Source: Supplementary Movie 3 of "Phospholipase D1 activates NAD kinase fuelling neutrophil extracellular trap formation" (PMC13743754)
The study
The authors use human blood neutrophils, enzyme inhibitors, lipid measurements and imaging to ask which lipid and metabolic pathways are involved in forming neutrophil extracellular traps (NETs: released, decondensed chromatin carrying antimicrobial proteins).

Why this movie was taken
It is one of five live-imaging conditions (unstimulated; PMA alone; PMA after DPI, a pan-PLD inhibitor or a PLD1 inhibitor). Here the cells were pretreated with DPI, an inhibitor of the NADPH oxidase NOX2, then stimulated with PMA, a protein kinase C activator. Blue is Hoechst 33342, a DNA dye; the grey image appears to be transmitted light. Confocal time-lapse over 4 hours, 100 frames, so roughly 2.4 min apart if evenly spaced as one continuous run. No clock or scale bar is visible in the first and last frames. The listing says 2 donors; it is not stated whether the file shows one donor or two in succession.

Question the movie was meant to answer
What happens to the shape of the cells and their DNA after PMA when NOX2 is inhibited?

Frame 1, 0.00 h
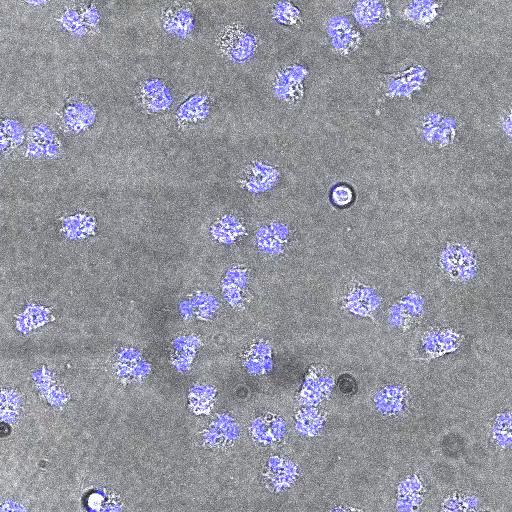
These are human blood neutrophils, short-lived killers that carry antimicrobial granules and a nucleus pinched into lobes. PMA bypasses surface receptors and activates protein kinase C, which normally drives assembly of the NADPH oxidase NOX2. In other work, the resulting oxidants free elastase from a granule complex with the help of myeloperoxidase; elastase first degrades F-actin, then enters the nucleus (PMC4471680). Histones are cleaved or modified, chromatin loosens, lobes merge, and after some hours the nuclear envelope and plasma membrane rupture to release a NET. DPI should block this at the oxidase, though it also inhibits other flavoenzymes, so any effect is not proof of NOX2 alone. Protein kinase C's other targets, including adhesion and the cytoskeleton, should remain open to PMA.

Those targets already seem to be responding. Most cells have granular cytoplasm and irregular, ruffled edges, and some are elongated, whereas the cells in the unstimulated companion movie start round, smooth and refractile. Spreading and ruffling have therefore probably begun under PMA despite DPI; the exact delay since PMA is not given. The chromatin is still packaged: Hoechst is confined to compact nuclei, many with two or more distinct lobes, and no DNA cloud extends beyond a cell. Because Hoechst 33342 enters living cells, this signal shows where DNA lies, not whether membranes have failed. One or two round, highly refractile bodies look like the unstimulated neutrophils, so they may be cells that have not spread; dying cells are the alternative.

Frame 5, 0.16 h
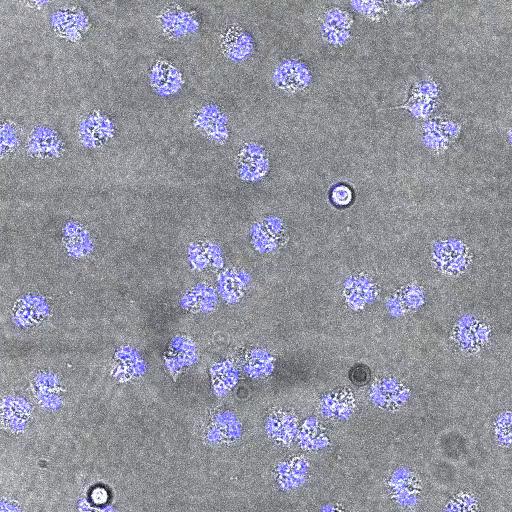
The neutrophils are alive and motile, and their cytoskeleton is still working. Over about ten minutes many crawl roughly a cell's width, in different directions, touching neighbours and separating again, while others barely leave their place. One cell near the top right trails a thin tail, probably a retraction fibre still stuck to the surface as its rear pulls in.

Several cells that began elongated are now rounder with fringed edges, so the early polarity I suggested was not building up in them. Phorbol ester gives protein kinase C no directional cue, so it may be evening out front and rear; settling after handling could do the same.

The chromatin remains packaged. Lobes shift and turn as the cells deform, but Hoechst stays inside each cell, with no lasting lobe fusion or DNA release. That does not yet show that DPI is protecting them, because PMA alone usually needs much longer to drive NET release.

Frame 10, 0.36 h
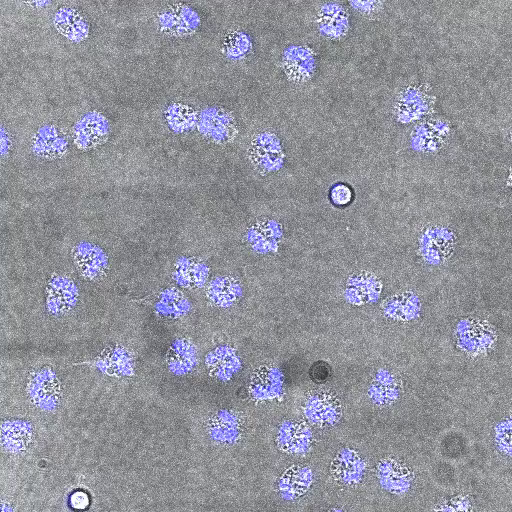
The neutrophils keep crawling and exchanging contacts, so their actin machinery is still working under DPI. Two cells in the upper part of the field come together edge to edge, while groups lower down loosen. Moves are mostly about a cell's width or less, in no shared direction. Most cells stay broad and fringed, consistent with phorbol ester driving the cytoskeleton without setting a lasting front and rear.

The thin tails need a correction: one cell grows one while its body hardly moves, then shifts slightly toward it, so it is not simply a retraction fibre left behind. It may be an exploratory protrusion or a membrane tether; a few tails point the way loose bodies drift, so fluid flow may draw them out.

The chromatin remains inside the cells. Separate lobes are still clear in some, and changes in nuclear outline look like turning and squeezing, not steady swelling. It is still too early to credit DPI.

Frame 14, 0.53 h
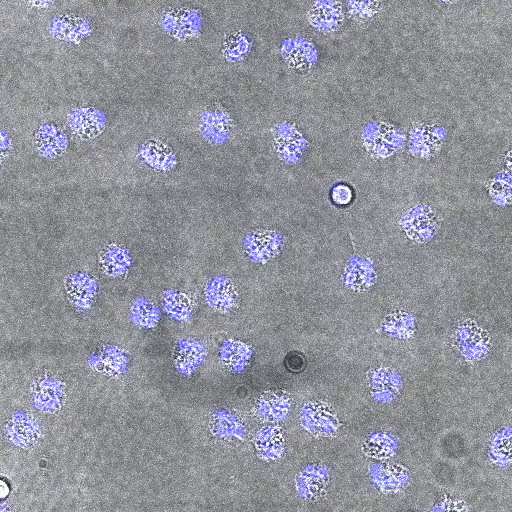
The neutrophils go on crawling without lasting cohesion, so adhesion and actin turnover are still dynamic under DPI. The touching pair in the upper middle part within minutes: one cell walks more than its own width away while its partner stays nearly put. In the upper right, one cell swings around its neighbour, and the two end up side by side.

Two thin tails vanish within a few minutes. The body of one of these cells then moves about a cell's width the way its tail had pointed. A new tail on another cell also points along that cell's slow path. This favours leading protrusions or tethers over trailing retraction fibres, and because the new tail runs largely across the drift of loose bodies, it weakens my flow explanation.

Chromatin remains mechanically flexible but contained. In one cell the lobes stretch apart as it elongates, then regroup as it rounds up, which is reversible deformation rather than the sustained swelling expected before NET release. It remains too early to credit DPI.

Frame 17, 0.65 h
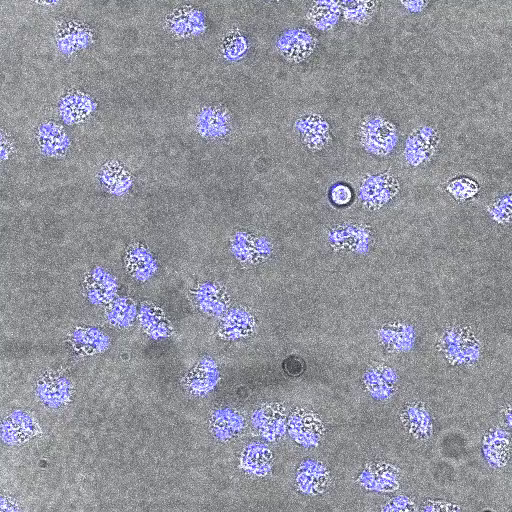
Some neutrophils now hold a direction for several minutes, so DPI has not prevented sustained actin-driven crawling. One cell walks steadily, by more than its own width, until it lies beside the round, Hoechst-positive refractile body; one approach cannot separate attraction to a dying cell from chance. Another leaves its partner near the lower right with similar persistence. This qualifies my idea that PMA evens out front and rear: polarity can persist briefly, although fringes on some nearly stationary cells switch sides.

The cell with the upward tail advances about a cell's width the way it pointed as the tail shortens and disappears, again favouring a leading protrusion or tether. Near the right edge, one cell leaves its neighbour and becomes compact, smooth-edged and pointed. It keeps moving, so reduced spreading or partial detachment is likelier than death.

Elsewhere cells gather into short chains. Their lobes spread and regroup, but the chromatin stays within them, with no sustained swelling.

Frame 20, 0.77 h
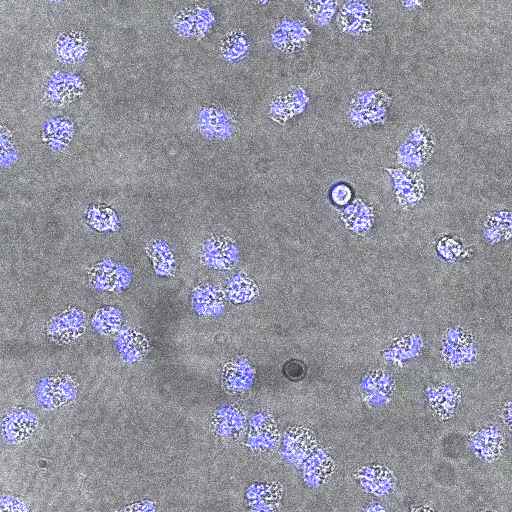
The neutrophils keep making short directed runs and swapping partners, so actin turnover and adhesion remain active under DPI. The cell that had walked up to the round refractile body now leaves: it stretches away, moves its bulk over to touch the cell above, and keeps a pointed rear. A second cell arrives and contacts the body. The first cell's departure without visible engulfment weakens lasting attraction as an explanation, though the second visit could be either attraction or chance. That pointed rear also corrects my leading-protrusion idea: extensions can mark either end of a crawling cell.

The compact, smooth-edged cell travels about two of its widths and regains a rough fringe on one side, supporting reduced spreading, not death. Another cell, on the left, also tightens while still moving, so compaction is probably a phase of crawling.

Lobes spread and regroup again, and Hoechst stays within the cells without sustained swelling. At about 46 minutes, this still cannot be credited to DPI.

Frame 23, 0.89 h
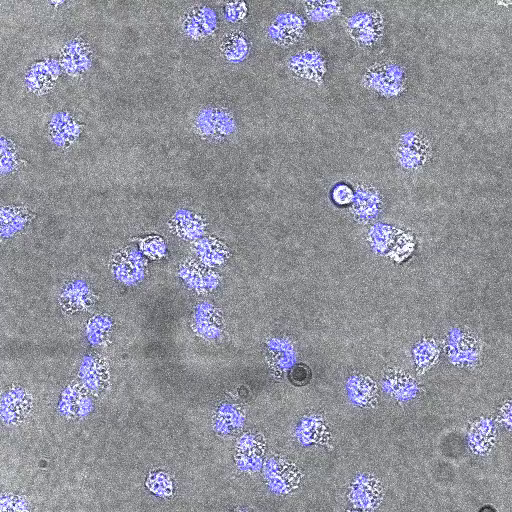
The neutrophils still crawl in short runs and break contacts, showing that under DPI they can still remodel actin and release their grip on neighbours. In the lower right, two cells pass each other in opposite directions, briefly completing a four-cell chain that then opens. Near the bottom, another cell leaves its row, so these chains look like crossing paths rather than stable adhesion.

The cell that left the refractile body reverses, leaves its upper neighbour and meets the compact cell. Its pointed "rear" was therefore not a fixed polarity. Meanwhile, the second visitor stays in contact and moves around the body without visible engulfment, leaving attraction possible. The left compact cell also stays motile, rounding a neighbour, so compaction again does not mean death.

Chromatin stays within the cells. In one nearly stationary cell the lobes separate, then close up, without lasting swelling. At 53 minutes, DPI protection remains unproven.

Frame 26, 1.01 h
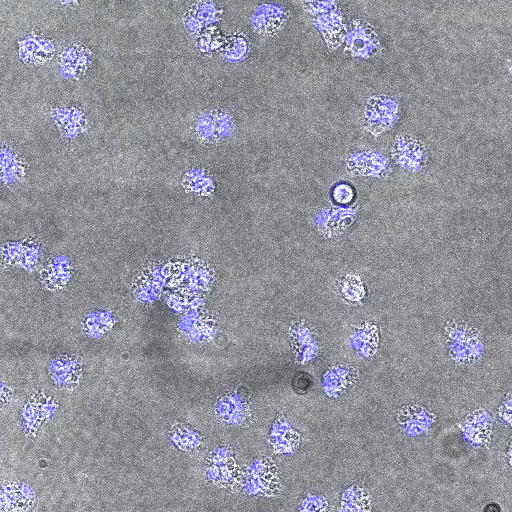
The neutrophils still run, stop and rearrange, and about an hour in their polarity and contractility look intact under DPI. One lower-right cell walks steadily about two of its widths, so PMA has not abolished persistence. Around the refractile body, the second visitor works round it and leaves; the first leaves the compact cell, elongates with its nucleus leading, and returns to touch the body. A repeat visit makes local attraction more plausible, but neither visit led to visible engulfment, and chance re-encounter remains possible. The compact cell crawls off and regains a fringe, again alive.

In the centre, neighbours close in around the left compact cell, forming a tight clump as another member leaves upward. Meanwhile the left-hand chain comes apart. PMA can increase integrin adhesion, so the clump might outlast earlier contacts, but that is unproven.

Nuclei still deform without sustained swelling: one almost stationary cell again shows two distinct lobes. Round clearings in a few cells could be vacuoles or folds between lobes. No DNA has escaped, but DPI protection remains unproven.

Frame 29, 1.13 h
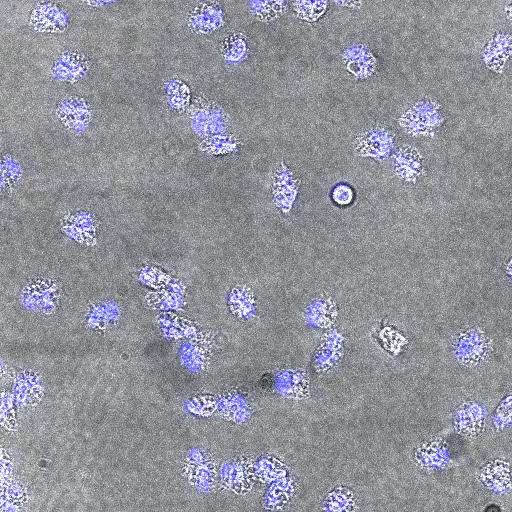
The neutrophils undo contacts as readily as they make them, so PMA-stimulated adhesion is not locking them together under DPI. The central clump stays tight for a few minutes, then opens: one cell crawls out toward the right and the rest string into a loose chain, against my guess that this clump might last. At lower right two cells meet, overlap and pull apart again, so their brief shared outline was not fusion. The visitor leaves the refractile body and elongates farther away, again without visible engulfment.

The compact cell crawls on, smooth and pointed, with its Hoechst now faint. Its nucleus probably lies outside the focal plane as the cell thickens or lifts; DNA loss is unlikely, as no cloud surrounds it.

Two cells converge on the nearly stationary cell whose lobes were distinct; its Hoechst now looks broader and more even. Those lobes have closed up and reopened before, so only persistence would suggest decondensation. No NET is visible.

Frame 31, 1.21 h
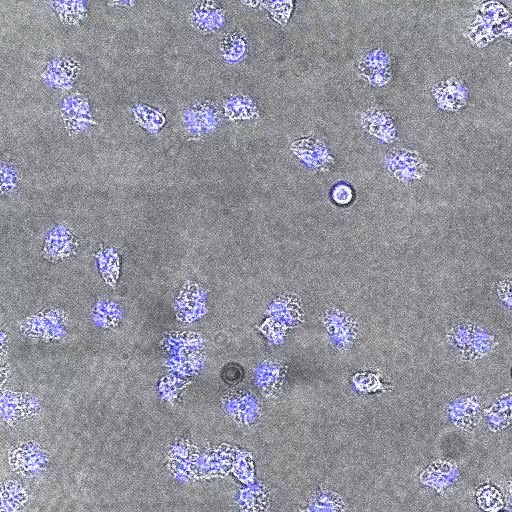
The neutrophils keep breaking contacts and resuming directed crawling at about 73 minutes, so traction and rear release still work under DPI. Both neighbours leave the nearly stationary cell in the upper middle, one narrowing as it goes and the other swinging round first. The central chain also loses its top member, while a cell from the pair below joins its base and other cells meet to the right: contacts are exchanged rather than consolidated.

The compact cell's Hoechst returns as it crawls about a cell width, supporting a focus change over DNA loss. Its nucleus lies toward the advancing end and fine strands trail behind, probably retraction fibres here. The visitor turns past the refractile body without touching it, weakening sustained attraction.

Elsewhere a nucleus stretches into two distinct lobes, so chromatin remains packaged there. The newly freed cell keeps its broad, even Hoechst, making neighbour overlap unlikely; flattening or early decondensation remain possible, but five minutes cannot distinguish them. No NET is visible.

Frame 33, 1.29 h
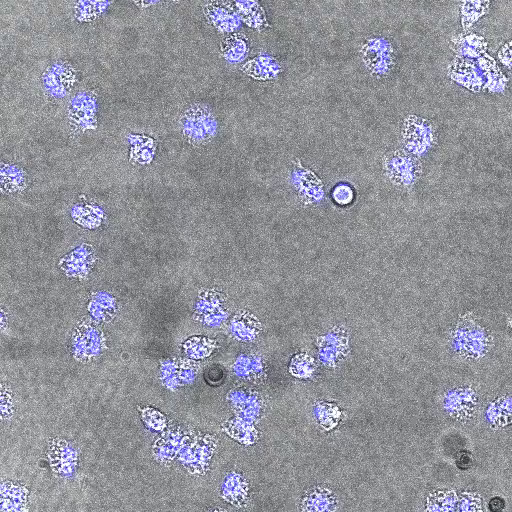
The neutrophils still convert contacts into departures at about 77 minutes, so front–rear switching and detachment remain intact under DPI. The central chain comes apart: its overlapping pair separates into a smooth oval cell and one with two Hoechst-filled lobes, so their merged outline was not fusion. The base cell breaks off with a point on one side, then shows one on the opposite side as it meets the bottom row, suggesting rapid repolarisation. The pair to the right splits in opposite directions, and each cell finds another neighbour.

The compact cell advances about its own width, nucleus foremost; its trailing strands shorten to a point and vanish, supporting retraction fibres. The visitor touches the refractile body after all, then draws back slightly, so local attraction regains some plausibility, still without visible engulfment.

The nearly stationary upper-middle cell keeps broad, even Hoechst without clear lobes. This persistence makes a brief turn less likely, but sustained flattening and early decondensation remain open. No NET is visible.

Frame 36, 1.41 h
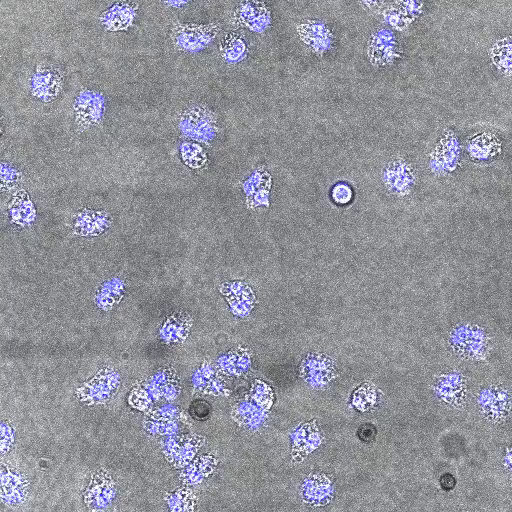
The neutrophils still polarise, pull in their rears and detach at about 85 minutes, so actomyosin contraction persists under DPI. The visitor shows this best: beside the refractile body it stretches into a dumbbell with Hoechst-filled lobes at both ends, then draws in the end nearer the body and regroups about two widths away. Its lobes remain deformable and separable, with no sign of fusion. Leaving again without visible engulfment argues against lasting capture.

In the lower centre, four cells pack tightly and scatter within minutes. The row beneath gains members at both ends, becoming a longer chain; only persistence would suggest firmer adhesion.

The nearly stationary upper-middle cell, now touched by a neighbour from below, keeps broad Hoechst, but the nucleus shifts to one side while the fringe remains opposite. Another almost stationary cell near the right edge also has broad, even Hoechst. Spreading could explain both; early decondensation is not excluded. No NET is visible.

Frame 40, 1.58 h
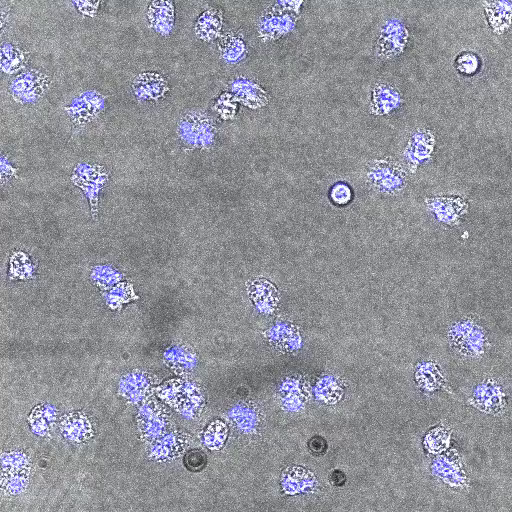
The neutrophils still crawl, squeeze past one another and detach at about 95 minutes, so DPI leaves actomyosin force and adhesion turnover working. In the lower centre, a smooth-edged cell slides across its broad, fringed partner, overlaps it completely, and emerges on the far side with distinct nuclear lobes, while the partner barely moves; their shared outline was overlap, not fusion. On the left, a cell advances with a long tail trailing behind, here probably a stretched, still-adherent rear.

The visitor travels upward and is now several widths from the refractile body, further weakening lasting attraction. A second refractile body drifts in from the right edge, so it is probably a loose cell, not one that rounded up here.

The lower-left chain shortens into a clump whose members keep shifting; its persistence makes somewhat firmer adhesion plausible.

The nearly stationary upper-middle and right-edge cells keep broad Hoechst without clear further spread, which favours flattening over progressive decondensation without settling it. No NET is visible.

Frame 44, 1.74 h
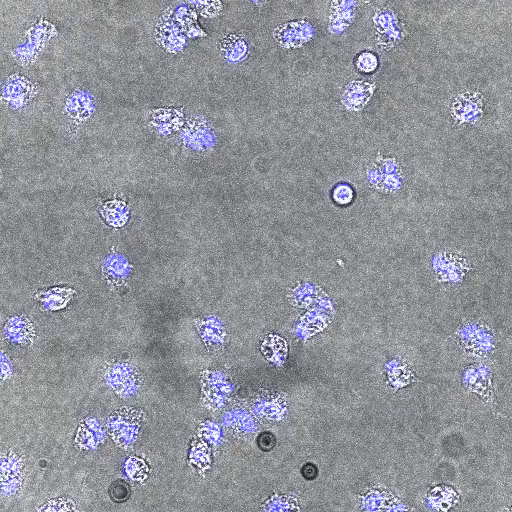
The neutrophils break up even their most lasting cluster, so at about 104 minutes adhesion turnover still works under DPI. The lower-left clump pulls into a chain, then separates as some members crawl toward the centre and others stay left; this weakens my suggestion of firmer adhesion. To the right, a cell crawls up to a two-lobed neighbour as that neighbour's smooth-edged partner leaves.

The left-hand cell needs a correction: its body moves about a cell's width the way its tail pointed while the tail disappears, so the tail was not simply a trailing rear. The cell may have reversed, or contracted toward an anchored tip.

The second refractile body keeps drifting and reaches two cells, supporting a loose cell, while the first stays put, probably stuck.

Chromatin remains packaged: a nearly stationary cell on the right, with broad Hoechst earlier, now shows three distinct lobes. That makes flattening or rotation a likelier explanation for the other broad nuclei, which have not clearly expanded. No NET is visible.

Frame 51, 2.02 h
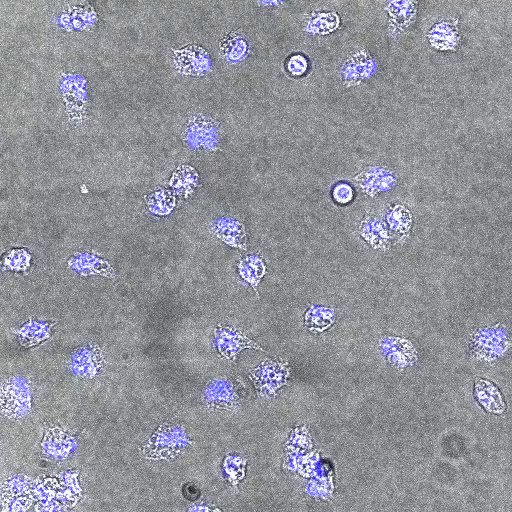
By about two hours the neutrophils still crawl, respread and shed contacts, and single cells now move at a median of about 1.4 µm/min, faster than in the first half hour. The PMA-alone companion movie looks different by this stage: its cells barely move, and over half of its separable nuclei have swollen into large discs, which almost none have here. That is the first strong sign of a DPI block. In other work, oxidant-released elastase degrades F-actin before entering the nucleus (PMC4471680), so blocking oxidants could preserve both crawling and packaged chromatin.

In the centre, a smooth-edged cell slides past its partners until it lies against a fringed neighbour. When that pair separates, one cell drifts left and draws out a tail on the opposite side, here a trailing attachment. Near the right edge, a fringed cell narrows, loses its fringe within about 17 minutes and becomes a smooth oval, so some cells are starting to stop ruffling.

Near the top, several cells jostle the drifting refractile body, then leave it apparently intact. Lower down, three cells gather at a dark round body that had stayed put; it shifts only as they arrive, so they probably push or pull it, with uptake possible. The upper-middle and right-edge nuclei stay broad without expansion. No NET is visible.

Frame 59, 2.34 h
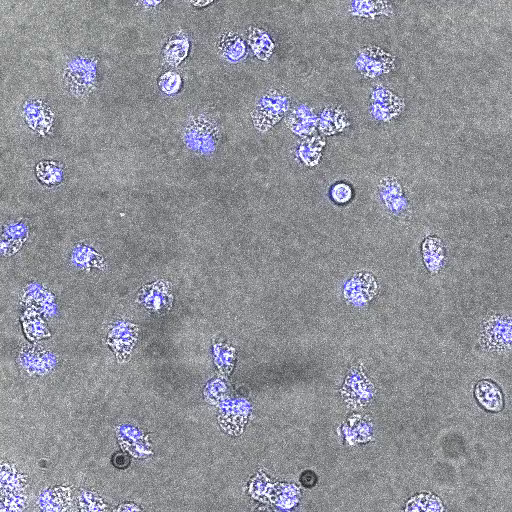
At about 140 minutes the neutrophils still generate traction and let go, and this now shows in how they handle loose bodies. Around the stuck refractile body, three neighbours gather and crowd against it. The last to leave crawls upward, drawing its rear into a narrow neck that still touches the body before it snaps free. The body remains in place and intact, so the neck suggests real adhesion but not engulfment.

The drifting refractile body, first jostled near the top, had come to rest and lay still for about seven minutes. Once neighbours press against it, it travels nearly 50 µm to the left within about 12 minutes and ends against another cell. Starting only with contact favours hauling by crawling cells over fluid drift. A dark body likewise moves upward with a cell at lower left. The dark body surrounded by three cells at two hours emerges free as they disperse, so uptake, which I left possible, did not occur.

In the upper-middle cell, Hoechst gathers into one half beside granular cytoplasm, weakening progressive decondensation. The smooth oval cell near the right edge now hardly moves, but its DNA remains contained. No NET is visible.

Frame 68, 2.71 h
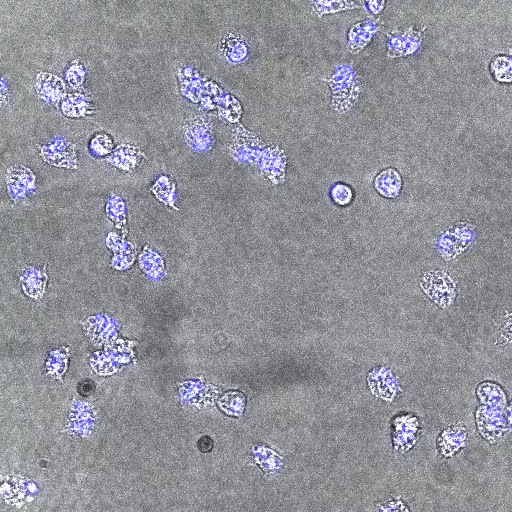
At about 163 minutes most neutrophils still crawl and exchange neighbours, but a few have settled into a quieter state. The cell beside the stuck refractile body loses its fringe, becomes smooth-edged, and stays almost in place for about 15 minutes. Smooth cells in the lower centre and at the right edge likewise hardly move while neighbours come and go. These three probably have less actin-driven ruffling. Because smooth cells crawled on earlier, this may be a pause, although early death or a route toward NETs that bypasses NOX2 remains possible. Their Hoechst stays inside, without clear swelling.

The drifting refractile body passes between cells and stays in contact with one, intact and not engulfed. A dark body travels several widths leftward, partly with no cell touching it, so towing now looks less necessary than I suggested.

The upper-middle nucleus has not expanded, further weakening progressive decondensation there. No NET is visible, and motile cells still dominate, consistent with a DPI block.

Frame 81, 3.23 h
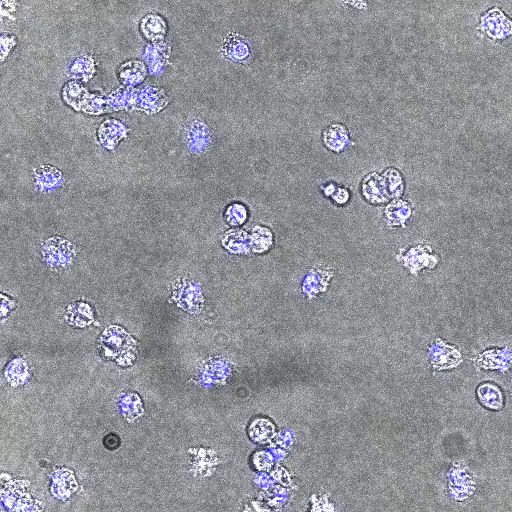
At about 3.2 hours under DPI, many neutrophils still crawl and regroup, but more are smooth and round, so weaker spreading is gradually joining active motility. The smooth cell near the stuck refractile body gains an equally smooth partner, and the two stay pressed together while a third arrives. The lower-centre smooth cell, still at first, later shifts as neighbours gather into a chain; it may have resumed crawling or been pulled. The right-edge smooth cell stays put.

A new behaviour appears in several cells: bright, knobbly outlines and large rounded protrusions that change within minutes, probably membrane blebs driven by contraction. One such cell in the upper middle rounds up smooth within about ten minutes. Early apoptosis or loss of adhesion could cause this. A cell lower down of this knobbly kind shows almost no Hoechst, probably because its nucleus is out of focus; no DNA cloud surrounds it.

The stuck body elongates, then pinches into two pieces. This starts before a crawling cell clearly touches it, so fragmentation of a dying cell is likelier than tearing. Around that contact its Hoechst signal falls by nearly half, from lost material or a focus shift. The drifting body turns right and then downward, repeatedly beside crawling cells, which fits hauling.

The upper-middle cell is retracting: its cytoplasm shrinks and its nucleus covers slightly less area, the opposite of NET swelling. No NET is visible.

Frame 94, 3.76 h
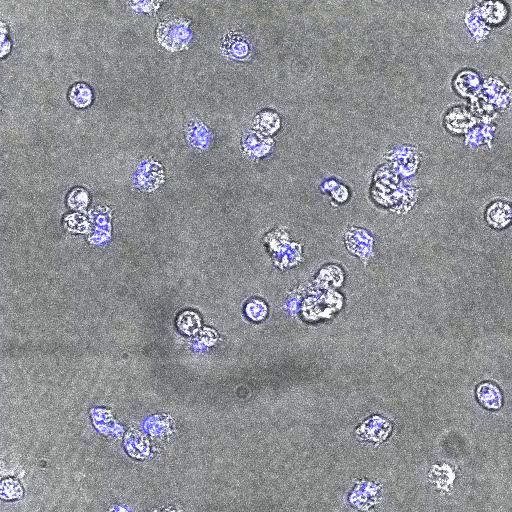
At about 3.8 hours, crawling neutrophils and passive ones now share clumps, and the crawlers probably do the hauling. The smooth round cell in the centre is the refractile body that had been moving with crawlers: over the preceding half hour it travelled more than 30 µm downward, always against a neighbour, and it stays almost still once they leave. It keeps its round outline and Hoechst, so it is probably an unspread neutrophil. Two clumps of smooth and fringed cells, one from the top and one from the bottom, travel several cell widths while changing shape. Fluid drift is unlikely because nearby isolated cells stay put. These contacts seem to outlast most earlier ones, perhaps because smooth cells release less readily; exact membership is hard to follow.

Motility is waning. Single cells now move at a median of about 0.5 µm/min, down from about 1.7 in the preceding half hour, and some still show bright, bulbous blebs.

The smooth pair beside the stuck body stays put until fringed cells crowd over it. The body's two pieces remain together without visible engulfment, with small blebs coming and going at their ends, still consistent with cell death.

The upper-middle nucleus has shrunk further, and the nearly stationary cell above it keeps a compact, ring-like nucleus. No NET is visible: loss of spreading has not led to DNA release, consistent with a DPI block.

